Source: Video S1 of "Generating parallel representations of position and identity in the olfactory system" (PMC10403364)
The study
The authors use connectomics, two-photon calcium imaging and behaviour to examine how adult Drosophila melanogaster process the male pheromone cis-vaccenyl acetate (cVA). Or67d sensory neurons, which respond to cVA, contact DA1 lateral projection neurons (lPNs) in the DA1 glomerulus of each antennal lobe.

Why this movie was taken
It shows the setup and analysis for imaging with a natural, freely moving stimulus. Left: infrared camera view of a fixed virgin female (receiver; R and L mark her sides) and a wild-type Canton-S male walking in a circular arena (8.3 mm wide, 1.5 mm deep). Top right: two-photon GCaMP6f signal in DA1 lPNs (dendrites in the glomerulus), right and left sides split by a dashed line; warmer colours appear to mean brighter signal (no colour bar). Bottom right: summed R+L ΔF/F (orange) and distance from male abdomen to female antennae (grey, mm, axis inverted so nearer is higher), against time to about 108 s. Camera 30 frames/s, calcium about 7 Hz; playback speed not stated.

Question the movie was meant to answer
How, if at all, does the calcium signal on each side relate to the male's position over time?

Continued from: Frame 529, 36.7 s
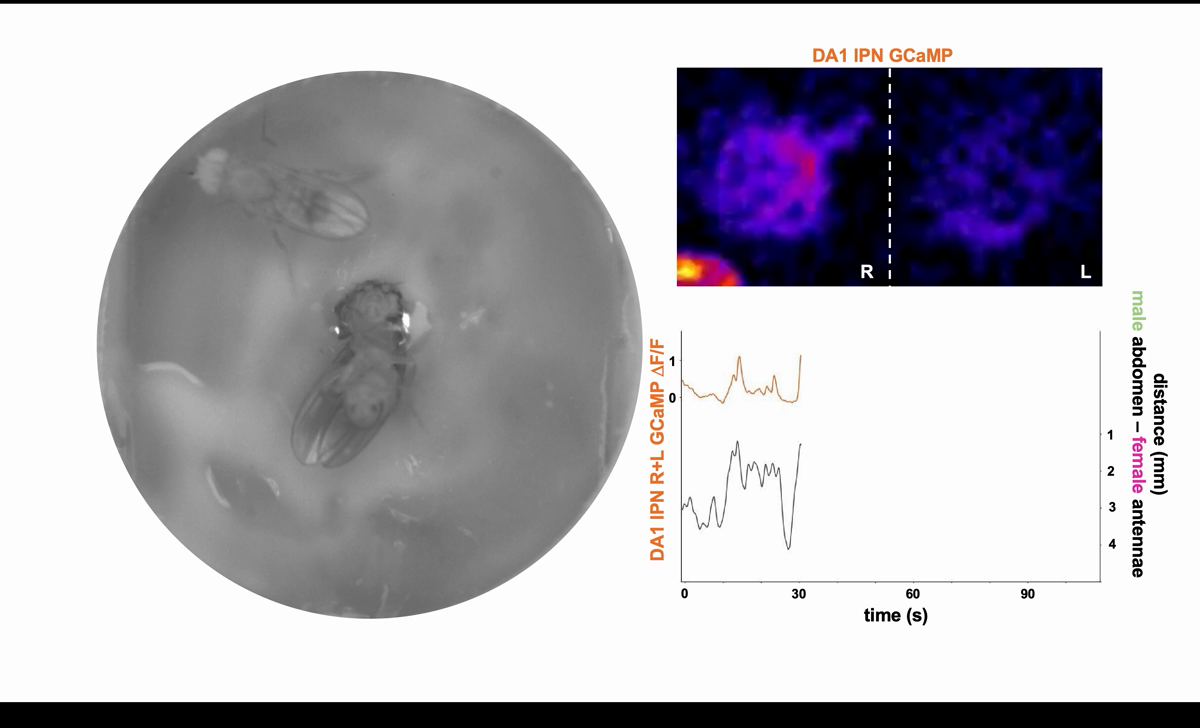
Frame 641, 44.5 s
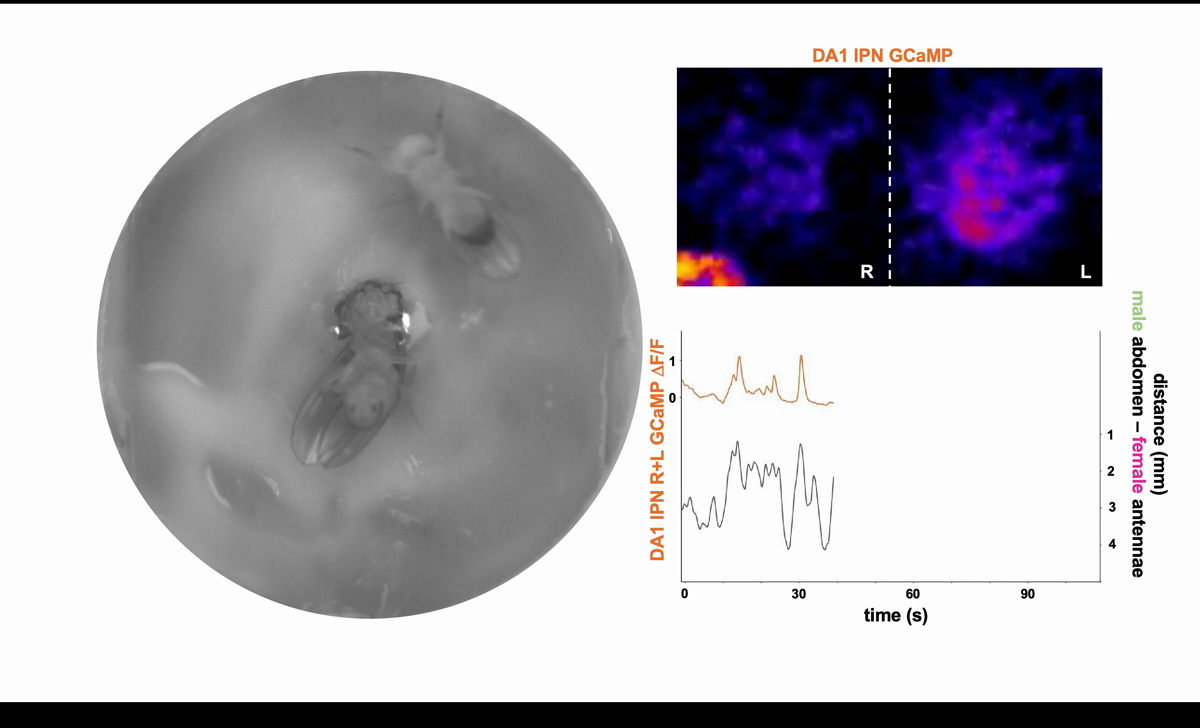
The female's left DA1 lPNs are probably starting a new response, after both sides lay quiet for several seconds. Summed ΔF/F drops quickly from its peak to slightly below 0, confirming the joint shutdown, and stays near −0.1 to −0.2. The male meanwhile lingers on her right, then circles behind her (about 4.1 mm) and up her left side. As his trailing abdomen reaches front-left, about 2.1 mm away, left dendrites brighten across the glomerulus while right ones stay dim. This repeats the earlier left-sided pass and mirrors the right-sided onset, strengthening the case that the lobe on his abdomen's side is favoured. The sum has not yet risen, so the onset needs confirmation.

Proximity is still not sufficient: soon after the peak, his abdomen came to about 2.1 mm while he was on her right, with no clear rise. Sensory adaptation or residual inhibition after the strong right-sided response could explain this, as could poor cVA transport. The right dendrites' brief glow while he was far behind-left is within their usual flicker.

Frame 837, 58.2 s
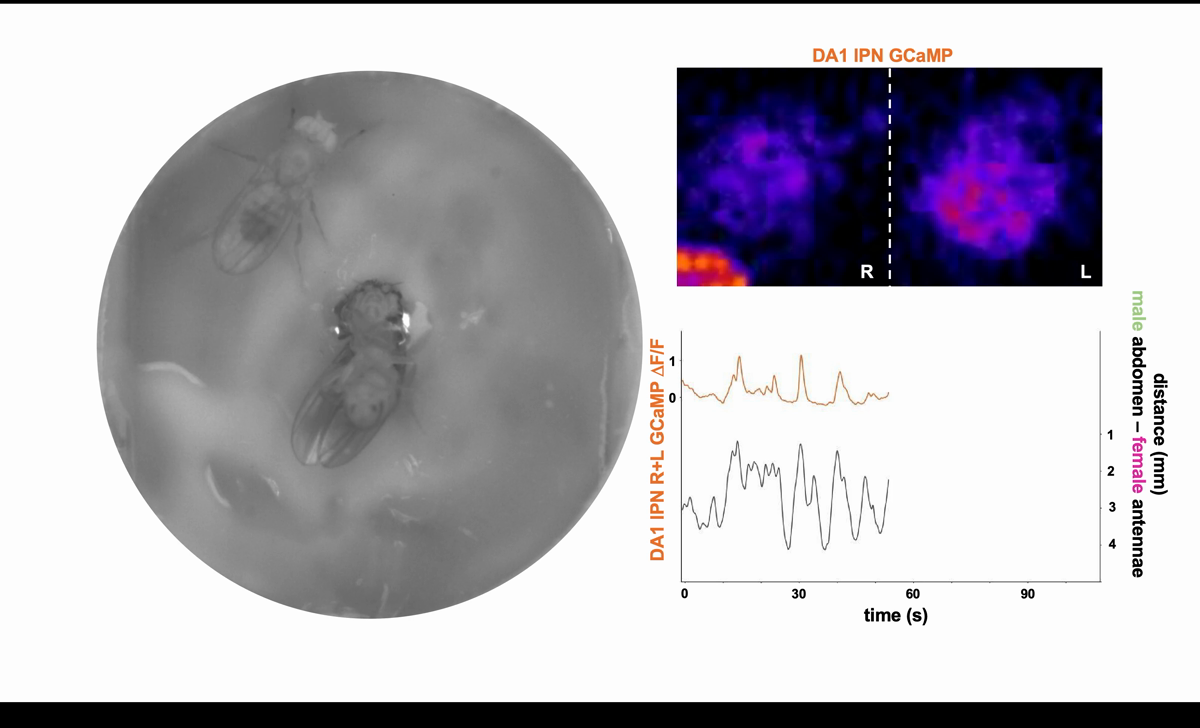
The female's left DA1 lPNs did mount the response I flagged as provisional, then gave only a weak second one. As his abdomen comes to about 1.5 mm, summed ΔF/F climbs to about 0.7, peaking under a second after closest approach. The left dendrites are strongly lit for about 1.5 s while his abdomen passes ahead and along her left, and the right glow falls to about half its level of the quiet seconds before and after. The cell bodies do not dim, so this hints that the active lobe suppresses the other. Both lobes go dark as he moves behind her and the sum returns to about −0.1.

A second approach on her left, to about 2.2 mm, brings only about 0.1. From then on the left keeps a modest glow, even with him behind her at about 3.6 mm and the sum near 0. The putative cell-body patch has also widened and the right glomerulus is slightly dimmer, so a small shift of the tissue in the imaging plane probably raised the left baseline. As his abdomen reaches front-right, about 2.2 mm away, both sides brighten slightly, with neither clearly ahead.

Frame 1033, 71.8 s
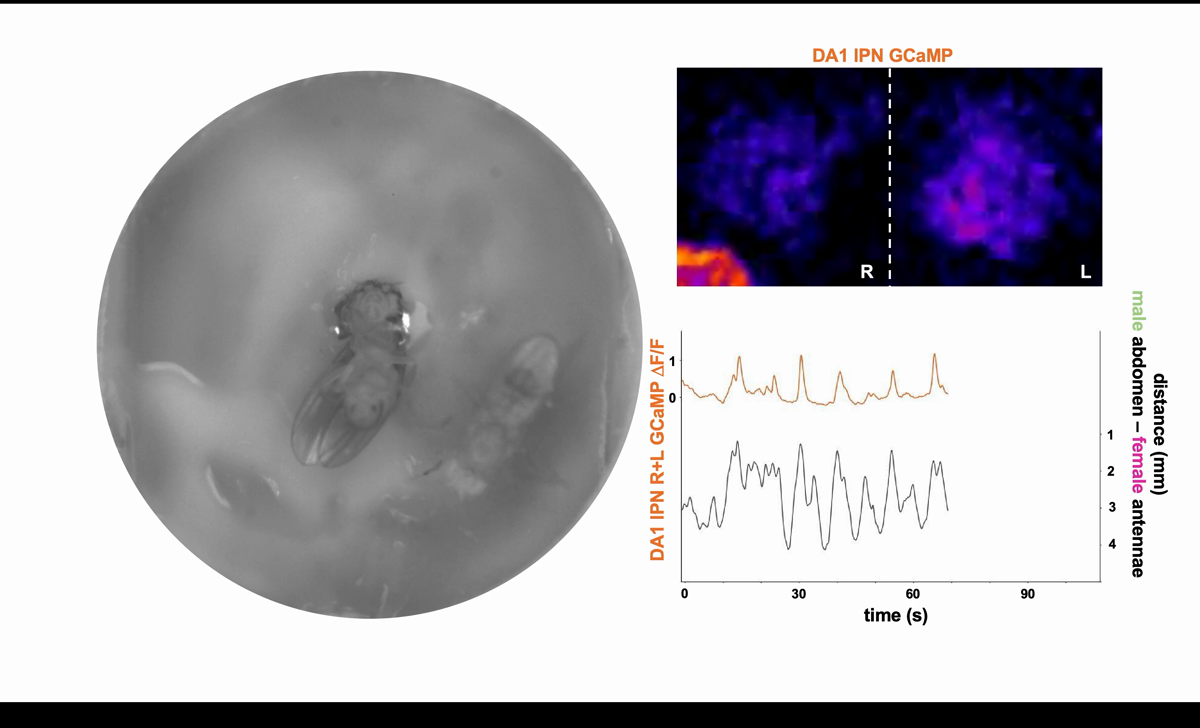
The female's DA1 lPNs give two bursts, and both start on the right. As the male swings his abdomen in front-right of her head, at about 1.5 mm, right dendrites flare for a fraction of a second with the left joining more weakly, then both fade; summed ΔF/F reaches about 0.7. It falls as he retreats behind her, and a later approach to only 2.4 mm brings almost nothing.

He then walks up her right and crosses ahead to her left, coming twice to about 1.8 mm. Right dendrites brighten over about half a second with his abdomen front-right, then the left blaze to twice their level while the right fade to background as his abdomen crosses to front-left. The sum merges this handover into one spike of about 1.2; the second approach, beside her on the left, gives a small shoulder (about 0.3) and a left-only rise. The sequence fits a bias toward the lobe on his abdomen's side.

Burst size does not track distance: 1.8 mm evoked more than 1.5 mm. Adaptation, inhibition or patchy cVA delivery could explain this.

Between bursts the left dendrites keep glowing while the sum is near 0 and he is far behind, as expected of the raised left baseline.

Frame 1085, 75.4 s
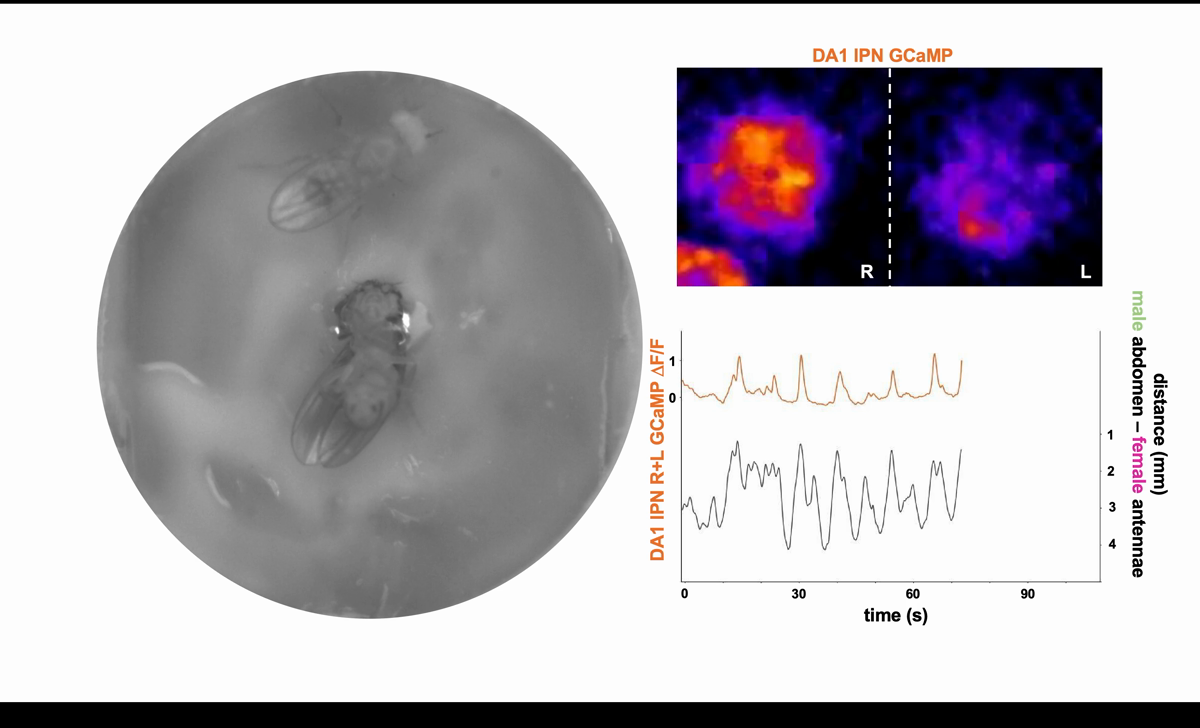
The female's right DA1 lPNs fire strongly as the male arrives on that side, as they did about 7 s earlier before the left took over. He walks behind her, along the wall on her right and then ahead, so his abdomen ends front-right. Over this path its distance closes from about 3.4 to 1.5 mm. Right dendrites stay near background while he is far out on her right, brighten modestly at roughly 2.2 mm, then light up across the glomerulus within about half a second. Summed ΔF/F jumps from near 0 to about 1.0.

This fits a bias toward the lobe on his abdomen's side, but only once enough cVA presumably reaches the antenna: being on the correct side is insufficient, and the steep late rise suggests a nonlinear dependence on distance. The left dendrites have hardly changed so far, apart from flicker, so the burst is right-led. Their steady glow while the sum is near 0 further supports the raised left baseline.

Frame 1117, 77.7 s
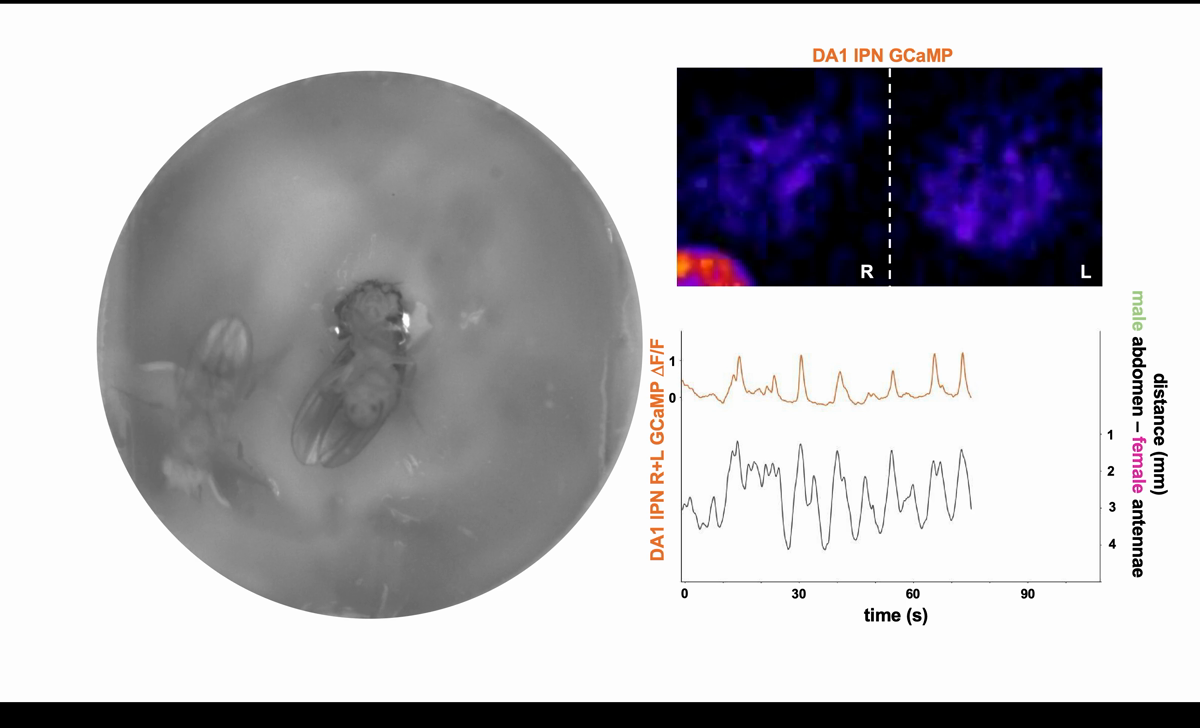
The female's DA1 lPNs turn the right-led burst into a brief bilateral one, then shut down. As the male pivots and his abdomen swings in close ahead of her, left dendrites go from dim to as bright as the right within about 0.4 s, while the right stay strongly active. Right-then-left recruitment repeats the 35.9 s sequence, and fits cVA reaching the left antenna as the source nears the midline.

Both sides drop steeply over the next 0.6 s, while his abdomen still appears about 1.5 mm ahead of her, and are dim before he walks away down her right side. As at 36.7 s, excitation seems to fail before proximity does, consistent with a short cVA pulse from his turn, adaptation or inhibition. The plotted traces do not show this order: there the sum has halved only when his abdomen is about 2.0 mm away. The trace is smoothed and the two views may be offset by a few tenths of a second, so the early fall is not secure. Summed ΔF/F peaks near 1.2 and returns to about 0 as distance reaches roughly 3 mm.

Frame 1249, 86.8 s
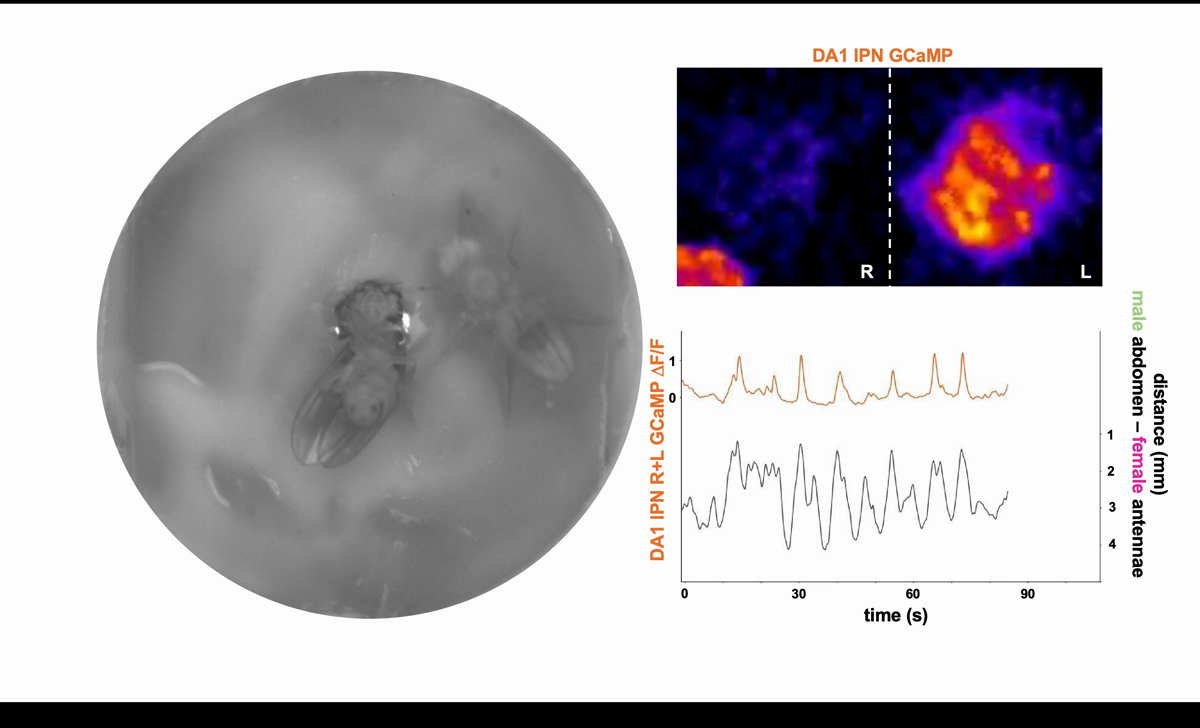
The female's left DA1 lPNs fire strongly as the male comes up her left side, while the right ones dim. For most of the interval he lingers behind and to her left, with his abdomen about 2.8-3.3 mm from her antennae, and summed ΔF/F stays near 0 to 0.2. The left dendrites glow slightly more than the right, no more than their raised resting level. Within the last half second the whole left glomerulus lights up as he walks forward. The right falls to about half its brightness of the preceding seconds, while the adjacent putative cell bodies hold steady. This opposite change is what inhibition between the lobes would produce, though the right signal is close to noise.

The side fits a bias toward the lobe on his abdomen's side, but the distance is surprising: his abdomen trails beside her, still about 2.6 mm away. Similar distances earlier brought little, so the steep distance dependence I suggested at 75.4 s cannot be a fixed threshold. His movement may have carried cVA to the left antenna, several quiet seconds may have let the pathway recover from adaptation, or the calcium view may run slightly ahead of the arena view. The sum has reached only about 0.35, partly because the right side is silent and probably because the plot lags.

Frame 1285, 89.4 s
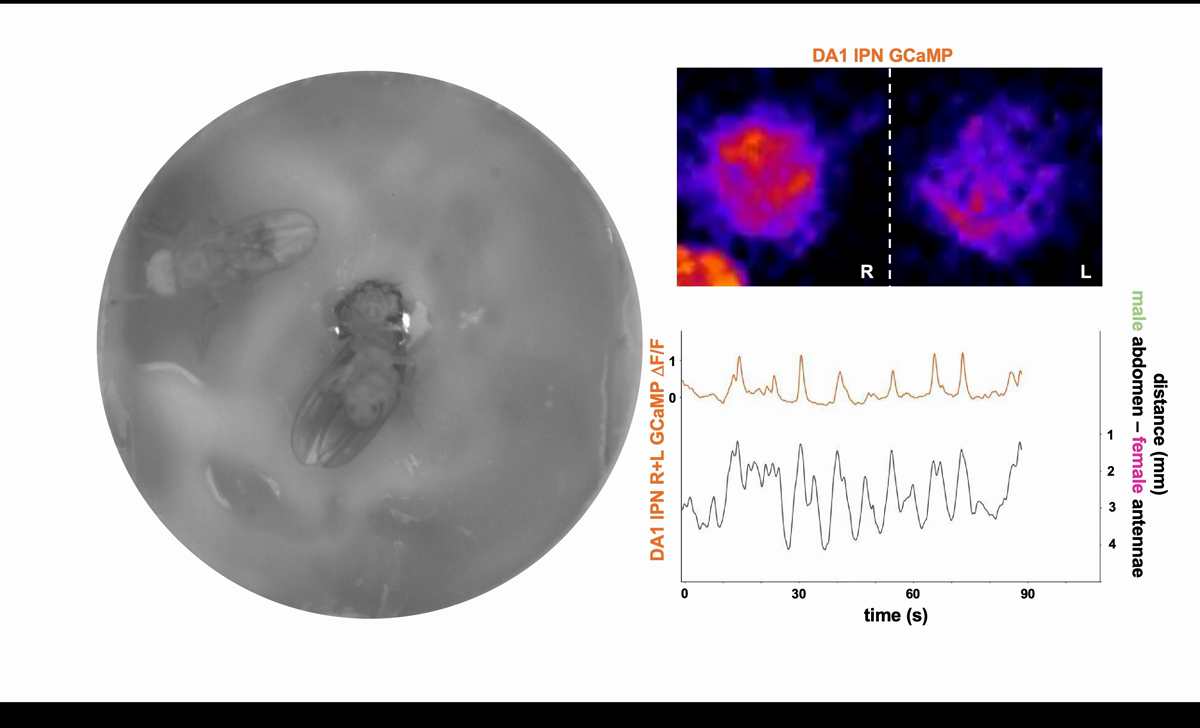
The female's DA1 activity passes from the left lPNs to the right as the male crosses ahead of her. Left dendritic calcium stays high for about half a second while his abdomen trails beside her, then fades over roughly 1.5 s. The right brightens only faintly as his abdomen crosses to front-right, then strongly within the last half second as he pivots and swings it toward her head. The adjacent putative cell bodies hold steady.

The side switch fits a bias toward the lobe on his abdomen's side, and resembles the earlier handovers in reverse order. But the left starts fading while his abdomen is still front-left and coming closer, from about 2.5 to 1.9 mm, so adaptation, inhibition or a passing cVA puff may contribute. This fade is slower than GCaMP6f decay, suggesting drive wanes gradually. The late right onset again ties strong recruitment to a close abdominal swing, here about 1.3 mm.

Summed ΔF/F peaks near 0.7, dips to about 0.4 and returns near 0.7, so the sum's two peaks hide the change of side.

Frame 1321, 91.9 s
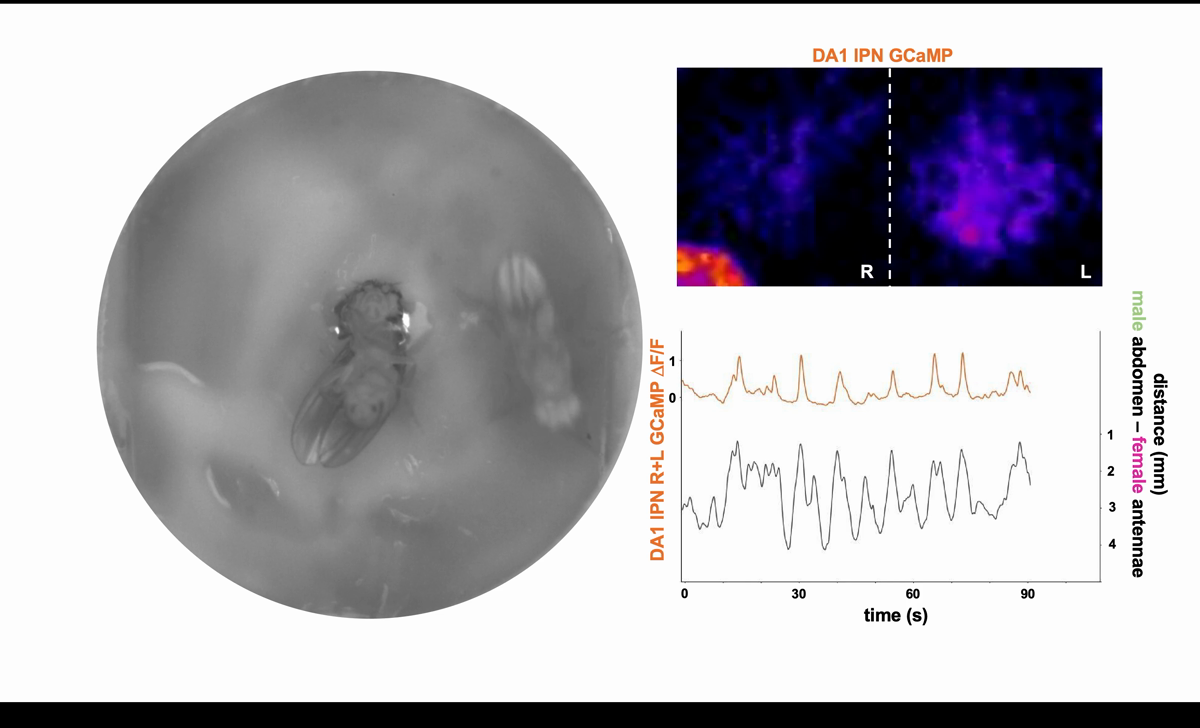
The female's DA1 lPNs switch sides again: the right burst ends, and about a second later the left lPNs fire briefly. Right dendritic calcium peaks as the male's abdomen swings in to about 1.3 mm, front-right, then drops within roughly 1 s. The fall begins while his abdomen is still almost at her head, as at 36.7 and 77.7 s. The left not only fails to join during this close swing but dims below its resting glow, as inhibition from the active right side would produce, although the signal is noisy.

The left lights up suddenly as he walks across ahead of her, then fades as his abdomen trails front-left to about 2.4 mm. At onset his abdomen is still ahead, if anything slightly rightward, and it reaches front-left only about half a second later. His crossing may carry cVA toward the left antenna. Calcium that repeatedly changes just before he arrives, here as at 28.9 s, could also mean that the two views are slightly misaligned. Summed ΔF/F falls from 0.7 to about 0.2, with only a small shoulder marking the left burst.

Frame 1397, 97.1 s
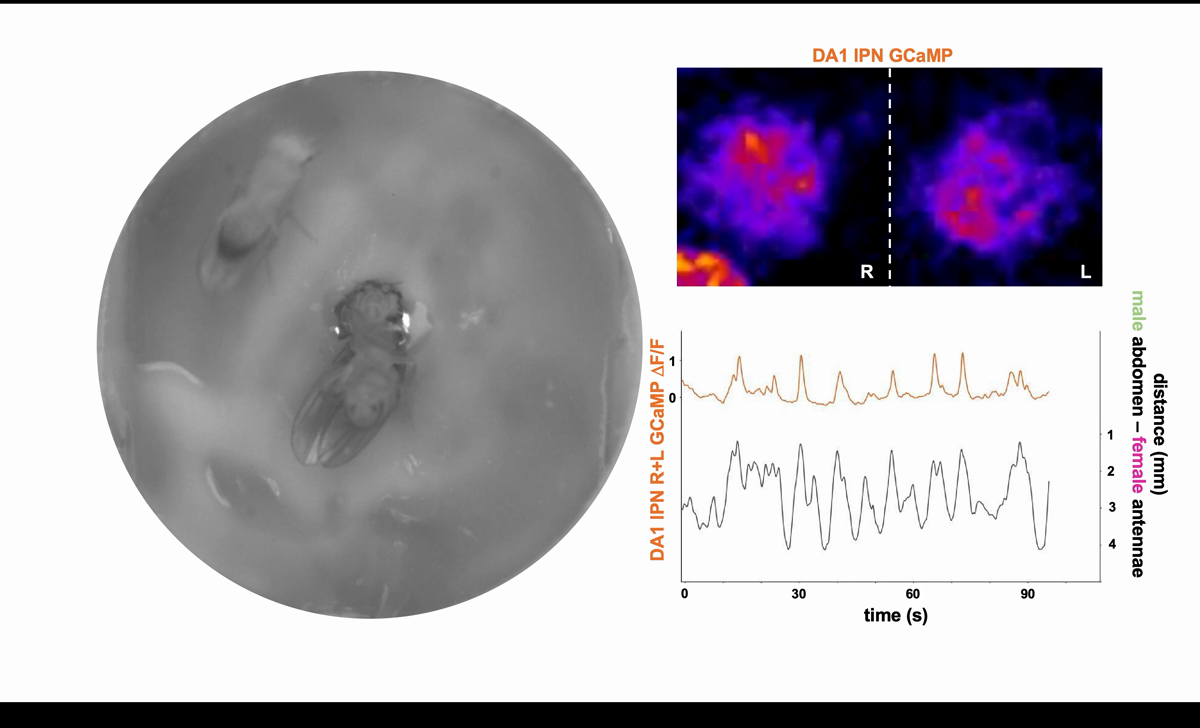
The female's right DA1 lPNs begin a new response as the male returns on that side, with the left ones probably joining. He first walks down her left side and along the wall behind her, taking his abdomen to about 4.1 mm. Right dendrites stay dim and summed ΔF/F settles near 0, consistent with little cVA reaching her antennae. As he comes up her right side and his abdomen closes to about 2.3 mm, right dendrites brighten modestly, then strongly across the glomerulus within about a second. The adjacent putative cell bodies do not brighten.

The right onset fits a bias toward the lobe on his abdomen's side. The left's rise is smaller and starts from a glow that persisted while he was far away, as expected of a raised baseline. If real, it may reflect crossed input or cVA reaching both antennae. The sum has reached only about 0.15, so the response's size needs confirmation.

